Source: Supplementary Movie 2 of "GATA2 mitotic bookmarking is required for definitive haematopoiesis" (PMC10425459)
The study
The authors ask how three blood-forming transcription factors, GATA2, GFI1B and FOS, behave with respect to chromatin while cells divide, using live imaging of tagged proteins, protein fractionation and genome-wide binding, and then mouse experiments.

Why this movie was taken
It is one of a set of live recordings, one per factor, in human dermal fibroblasts. The cells were co-transduced with lentiviruses to overexpress GFI1B fused to mCherry (red) and histone H2B fused to mTurquoise (blue, marks DNA). Where both overlap the colour looks pink to purple. Widefield time-lapse at 37 °C; the clip was cut to cover one cell division. The legend also mentions phase contrast, but the frames supplied show only red and blue on black, in a single panel. The printed clock runs from 0 to 225 min; the legend gives one picture every 10 min, which does not fit 225 exactly, so rely on the clock. Scale bar 10 µm.

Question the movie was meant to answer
Where is GFI1B in the cell, relative to the DNA, over the course of a division?

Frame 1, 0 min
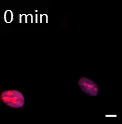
These human dermal fibroblasts are in interphase, and their GFI1B is held inside the nucleus. GFI1B is a zinc-finger repressor of blood-cell genes, known from other work to bind DNA and recruit the LSD1/CoREST complex through its SNAG domain (PMC5368270). Fibroblasts are not its normal setting, so the lentivirally expressed mCherry fusion reports where an abundant GFI1B can go, while H2B-mTurquoise, built into nucleosomes, marks the chromatin.

Division poses the test. When chromosomes condense and the nuclear envelope breaks down, a nuclear protein may stay on the chromosomes, as proposed for mitotic bookmarking factors, or disperse into the cytoplasm and be re-imported afterwards.

For now, two smooth oval nuclei, roughly 20 µm long, show no condensed chromosomes, and the cytoplasm around them is dark in both channels, which fits intact envelopes and efficient nuclear import. GFI1B overlaps H2B through the nucleoplasm but also concentrates in irregular patches. In the brighter nucleus H2B is somewhat weaker in the patches, which suits DNA-poor nucleoli collecting an overexpressed basic protein. In the dimmer nucleus H2B is about a third stronger in the patches than in the nucleoplasm around them, so there they are more likely chromatin-dense regions rich in GFI1B, or a nuclear fold, than nucleoli. One cell carries much more GFI1B than the other, probably reflecting different viral copy number or expression. Overlap at this resolution shows shared space, not DNA binding.

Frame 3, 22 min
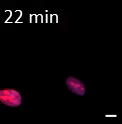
Both fibroblasts are still in interphase, and GFI1B remains confined to the nucleus. H2B shows no condensing chromosomes, and neither marker has spread into the cytoplasm.

The fibroblast with less GFI1B is on the move. Its nucleus travels about 11 µm toward the brighter one, which shifts only 2–3 µm, so stage drift cannot explain most of it. The roughly 0.4 µm/min of relative movement fits fibroblast crawling, in which actomyosin and microtubule motors, coupled to the nucleus through LINC complexes, keep it in step with the cell body. With no cytoplasm visible, nuclear repositioning inside a stationary cell is also possible.

The GFI1B-rich patches keep their arrangement and travel with the nucleus, so they are stable features rather than passing fluctuations. In the moving nucleus they again coincide with stronger H2B, so they follow dense chromatin, or a fold that thickens the nucleus, rather than a DNA-poor nucleolus. In the brighter nucleus nucleoli remain possible; the slight softening of its patches is within focus variation.

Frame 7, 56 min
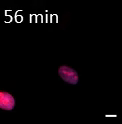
Both fibroblasts remain in interphase and keep GFI1B inside their nuclei, with no condensed chromosomes in H2B and no signal spilling into the cytoplasm. The fibroblast with less GFI1B keeps moving, its nucleus travelling about 12 µm in 34 min without changing size or orientation much.

The brighter nucleus also shifts, by about 6 µm. Both share a component of motion that could include stage drift, but they diverge by about 12 µm across it, so at least one is really moving. They are no longer getting closer: the two probably migrate independently.

In the less bright nucleus, the chain of GFI1B-rich patches keeps its layout for almost an hour, still matched by stronger H2B, as expected if it marks a lasting arrangement of dense chromatin or a persistent fold. In the brighter nucleus the patches gradually blur together. Early nucleolar disassembly is possible, but with H2B still smooth, nuclear tilt or focus explains it as well.

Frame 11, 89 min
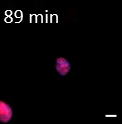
The fibroblast with less GFI1B has probably entered prophase. Its nucleus turns by roughly 45° while keeping its size and its chain of GFI1B-rich patches until 78 min. By 89 min it has shortened from about 20 to 16–17 µm and brightened, and H2B has changed from smooth to coarse, streaky clumps. Condensin-driven chromosome compaction would do this, and cell rounding would also shrink and brighten the nucleus in widefield. A tilt alone is less likely to coarsen H2B.

The GFI1B chain, which until 78 min lay over stronger H2B, breaks into separate patches as H2B clumps. Chromatin that carried GFI1B may be rearranging as it condenses. The match between the two is looser than before but still present, so GFI1B is neither cleanly on the condensing chromatin nor visibly leaving it. It has not spread into the cytoplasm, so the envelope is probably still largely intact.

The brighter neighbour stays in interphase and moves the opposite way, confirming independent motion; its earlier patch blurring was probably not mitotic.

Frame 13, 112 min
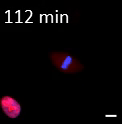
The nuclear envelope of the dividing fibroblast has broken down and GFI1B has left the chromatin, confirming the prophase reading. By 101 min GFI1B fills the cell as a dim haze around irregularly arranged, condensed chromosomes. By 112 min spindle microtubules have probably brought these chromosomes into a metaphase plate about 13 µm long. The plate lies across the cell's long axis, so the spindle presumably runs along it.

GFI1B shows no enrichment on the H2B-bright plate; allowing for the H2B signal itself, it looks if anything lower there than beside it. Its interphase patches are gone. The cell's summed GFI1B stays within about 10% of its prophase value, so spreading from nucleus to whole cell accounts for the dimming without degradation. Envelope breakdown only permits escape; GFI1B must also bind mitotic chromatin weakly. Phosphorylation of the linkers between zinc fingers, which in other C2H2 factors begins in mid-to-late prophase and accompanies their release from chromosomes (PMC4359306), is a plausible cause. A small bound fraction could go unseen.

The neighbour keeps GFI1B and its patches inside an intact interphase nucleus, so the release is specific to the mitotic cell.

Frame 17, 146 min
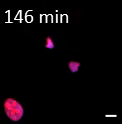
The fibroblast has separated its sister chromatids, and GFI1B returns to the chromatin of both daughters. The first sign may come at 123 min: the chromosomes form a rounder mass about 9 µm across, a tilted plate or the start of anaphase, and GFI1B signal over them is about 40% higher than at 112 min, although H2B there and the haze around them are unchanged. GFI1B may be starting to re-associate, though a tilted plate with more cytoplasm above and below it could give part of this. By 135 min two compact H2B masses lie about 20 µm apart along the cell's former long axis, supporting the predicted spindle direction. GFI1B is concentrated in both and the haze is nearly gone.

The cell's summed GFI1B barely changes, so the return re-uses existing protein. Phosphatases acting as CDK1 activity falls could restore DNA binding, while re-forming envelopes resume import. A rise at 123 min, before sisters visibly part, would favour binding first, but one frame cannot settle it.

By 146 min the daughters are 30 µm apart, probably through spindle elongation and then cell spreading. One nucleus is broader and dimmer, suggesting decondensation; the other stays compact and wedge-shaped. GFI1B's apparent lean toward one edge is largely channel offset, since the neighbour shows it too. Cytokinesis itself is not visible.

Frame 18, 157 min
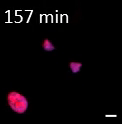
Both daughters keep GFI1B with their chromatin as they pass from telophase toward early G1, so the return seen at 135 min is holding. The compact, wedge-shaped nucleus now follows its sister: it broadens from about 7 to 10 µm across and dims in both markers. Chromatin decondensing as condensin activity falls, with nuclear import swelling the nucleus, would explain this. Flattening as the daughter respreads would also dim it, and GFI1B loss is not needed because H2B dims too.

The sister changes little, and the nuclei stay about 30 µm apart, so the fast separation is over. Both remain small and angular, perhaps shaped by the respreading cytoskeleton. Neither has stable GFI1B-rich patches like the mother's; if those were nucleoli, they have not yet visibly rebuilt.

The neighbour's nucleus moves about 7 µm toward the daughters with its patches retained, so it remains in interphase and motile.

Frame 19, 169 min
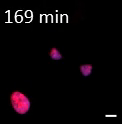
The two daughters are now moving as a pair, still with GFI1B in their nuclei. Both nuclei travel about 9–10 µm in 12 min, one leading and its sister following, yet remain about 30 µm apart. The neighbour's nucleus shifts only about 2 µm, so stage drift explains little of this. Respreading daughters often crawl after mitosis. A midbody bridge still joining them could coordinate the motion, but neither bridge nor cytoplasm is visible, and similar independent migration is possible.

The leading nucleus becomes slightly rounder and dimmer in both markers, fitting continued chromatin decondensation and nuclear expansion, although flattening or focus could contribute. Its GFI1B becomes less even, with a richer area at one corner that was faint before. The channel offset does not easily account for that corner, so nucleolar rebuilding may be starting, but one frame cannot establish it. The following sister changes little, and no GFI1B haze reappears around either nucleus, consistent with sustained nuclear retention.

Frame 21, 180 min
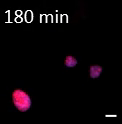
The daughters keep GFI1B in their nuclei as they continue to move in early G1, but the following one is now catching up. Its nucleus travels about 15 µm in 11 min against roughly 8 µm for the leader, so the gap falls from 30 to about 24 µm; the neighbour shifts only about 2 µm. At about 1.3 µm/min, this is some three times the mother's earlier drift. Detachment and contraction of the cell's rear could pull its nucleus forward, as could tension along a persisting midbody bridge or recentring of the nucleus within the respreading cell.

The following nucleus also loses its wedge shape and rounds up, consistent with envelope expansion and less squeezing by the cytoskeleton. The leader enlarges slightly and dims further in both markers.

The leader's GFI1B-rich corner persists as a more distinct spot near the nuclear edge, so it is not a one-frame flicker. H2B is not clearly depleted there, so a rebuilding nucleolus and a GFI1B-rich patch of chromatin or condensate are both possible.

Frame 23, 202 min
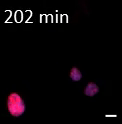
The daughters are further into early G1, their nuclei expanding while GFI1B stays inside. The leader widens from about 11 to 12 µm and rounds up, and the follower lengthens into an oval about 12 µm long. Both markers dim mainly because the same signal covers a larger area, as expected if chromatin decondenses, import swells the nucleus and the respreading cell flattens it. Bleaching is unlikely to be the main cause, since the neighbour's H2B, which is not saturated, holds steady. With no cytoplasmic haze, GFI1B leakage is not indicated.

The follower closes most of the remaining gap by 191 min, then slows. The leader keeps going and turns slightly across its sister's path, leaving them about 19 µm apart. The neighbour shifts similarly late on, so stage drift may contribute. Rear retraction or bridge tension remains possible.

The leader's GFI1B-rich spot is weak at 191 min and distinct again near the edge at 202 min, so it is probably one lasting feature. H2B is not reduced there, which does not favour a nucleolus over a GFI1B-rich patch of chromatin. The follower has no equally distinct spot.

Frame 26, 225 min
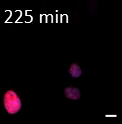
The daughters end the clip in early G1 with GFI1B still inside their nuclei. The leader's nucleus lengthens from about 12–13 to 14 µm and dims in both markers. Its summed signal falls too, H2B slightly more than GFI1B. Nucleosomal H2B should not be lost this fast, and the neighbour's H2B does not fade, so a focus change as the cell flattens is likelier than bleaching.

The leader also travels about 17 µm, while its sister and the neighbour shift only 3–4 µm, so this is not stage drift. It swings roughly 50° around its sister at a nearly constant 20 µm, as a persisting midbody bridge or cell–cell contact might impose, though independent crawling could do the same.

The leader now holds two or three GFI1B-rich patches, about 1.3 times its typical level, at changed positions. Nuclear rotation during the swing or reorganisation could explain the new layout. H2B is not depleted in them, as in the mother's patches, so rebuilt nucleoli are not shown. The neighbour's patches blur, then reappear by 225 min, supporting focus or tilt.

Overall, GFI1B was nuclear in interphase, visibly dispersed off metaphase chromosomes, perhaps beginning to return at 123 min, and concentrated on daughter chromatin by 135 min: no retention at metaphase is detectable here.

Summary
GFI1B is held inside the interphase nucleus, released when the nuclear envelope breaks down, and regained by both daughters. From 0 to 78 min two motile fibroblasts keep GFI1B in their nuclei, overlapping H2B and concentrated in long-lived patches. By 89 min the cell with less GFI1B is probably in prophase: its H2B coarsens, its nucleus shrinks and its GFI1B patches break up, but GFI1B stays nuclear. By 101 min GFI1B has spread through the cell, and at 112 min it shows no enrichment on the metaphase plate. At 123 min the haze persists, but GFI1B signal over the chromosomes is about 40% higher, possibly the start of its return. By 135 min the sister chromatids have separated and GFI1B is concentrated in both compact masses. The cell's summed GFI1B stays roughly constant throughout, so it is redistributed rather than destroyed and remade. From 146 to 225 min the daughter nuclei expand, round up and dim as chromatin probably decondenses and the cells respread, while GFI1B stays nuclear. The neighbour remains in interphase with nuclear GFI1B throughout.

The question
GFI1B lies with the DNA in interphase, including probable early prophase (0–89 min), is dispersed around condensed chromosomes at 101–112 min, may begin to re-associate at 123 min, and is concentrated on daughter chromatin from 135 min to the end. The movie answers clearly for visible location: the bulk of GFI1B leaves chromosomes from prometaphase to metaphase, with 112 min the best evidence and the undivided neighbour as a control, and it is enriched again while daughter chromatin is still compact. It answers only partly for chromatin binding. Widefield overlap cannot distinguish binding from sharing a nucleus, a small retained fraction could be hidden in the haze, a tilted plate could contribute to the rise at 123 min, and 11-min sampling misses the moments of release and return. This is one division of an overexpressed fusion in a fibroblast.

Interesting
First, GFI1B forms patches that outlast nuclear movement but disperse at mitosis. In the dividing cell they coincide with stronger H2B, favouring dense chromatin or a nuclear fold over nucleoli; in the neighbour H2B is weaker or no stronger there, so nucleoli remain possible. Confidence is moderate. Co-imaging fibrillarin or NPM1 and a heterochromatin mark, at near-endogenous GFI1B levels, would test this.

Second, GFI1B returns around 123–135 min, while chromatin is still compact. Rebinding as mitotic phosphorylation is removed could precede nuclear import, and the rise at 123 min hints at that order. In other C2H2 factors linker phosphorylation is reversed gradually during telophase (PMC4359306). Rapid return is well supported; the order is not. Imaging every 30 s with an import reporter, FRAP and phospho-site mutants of the zinc-finger linkers would separate the two.

Third, the daughters travel as a pair, and between 202 and 225 min one swings about 50° around the other at roughly 20 µm. A persisting midbody bridge could tether them, but confidence is low because no cytoplasm is visible. Labelling membrane and tubulin, then cutting any bridge by laser, would test it.

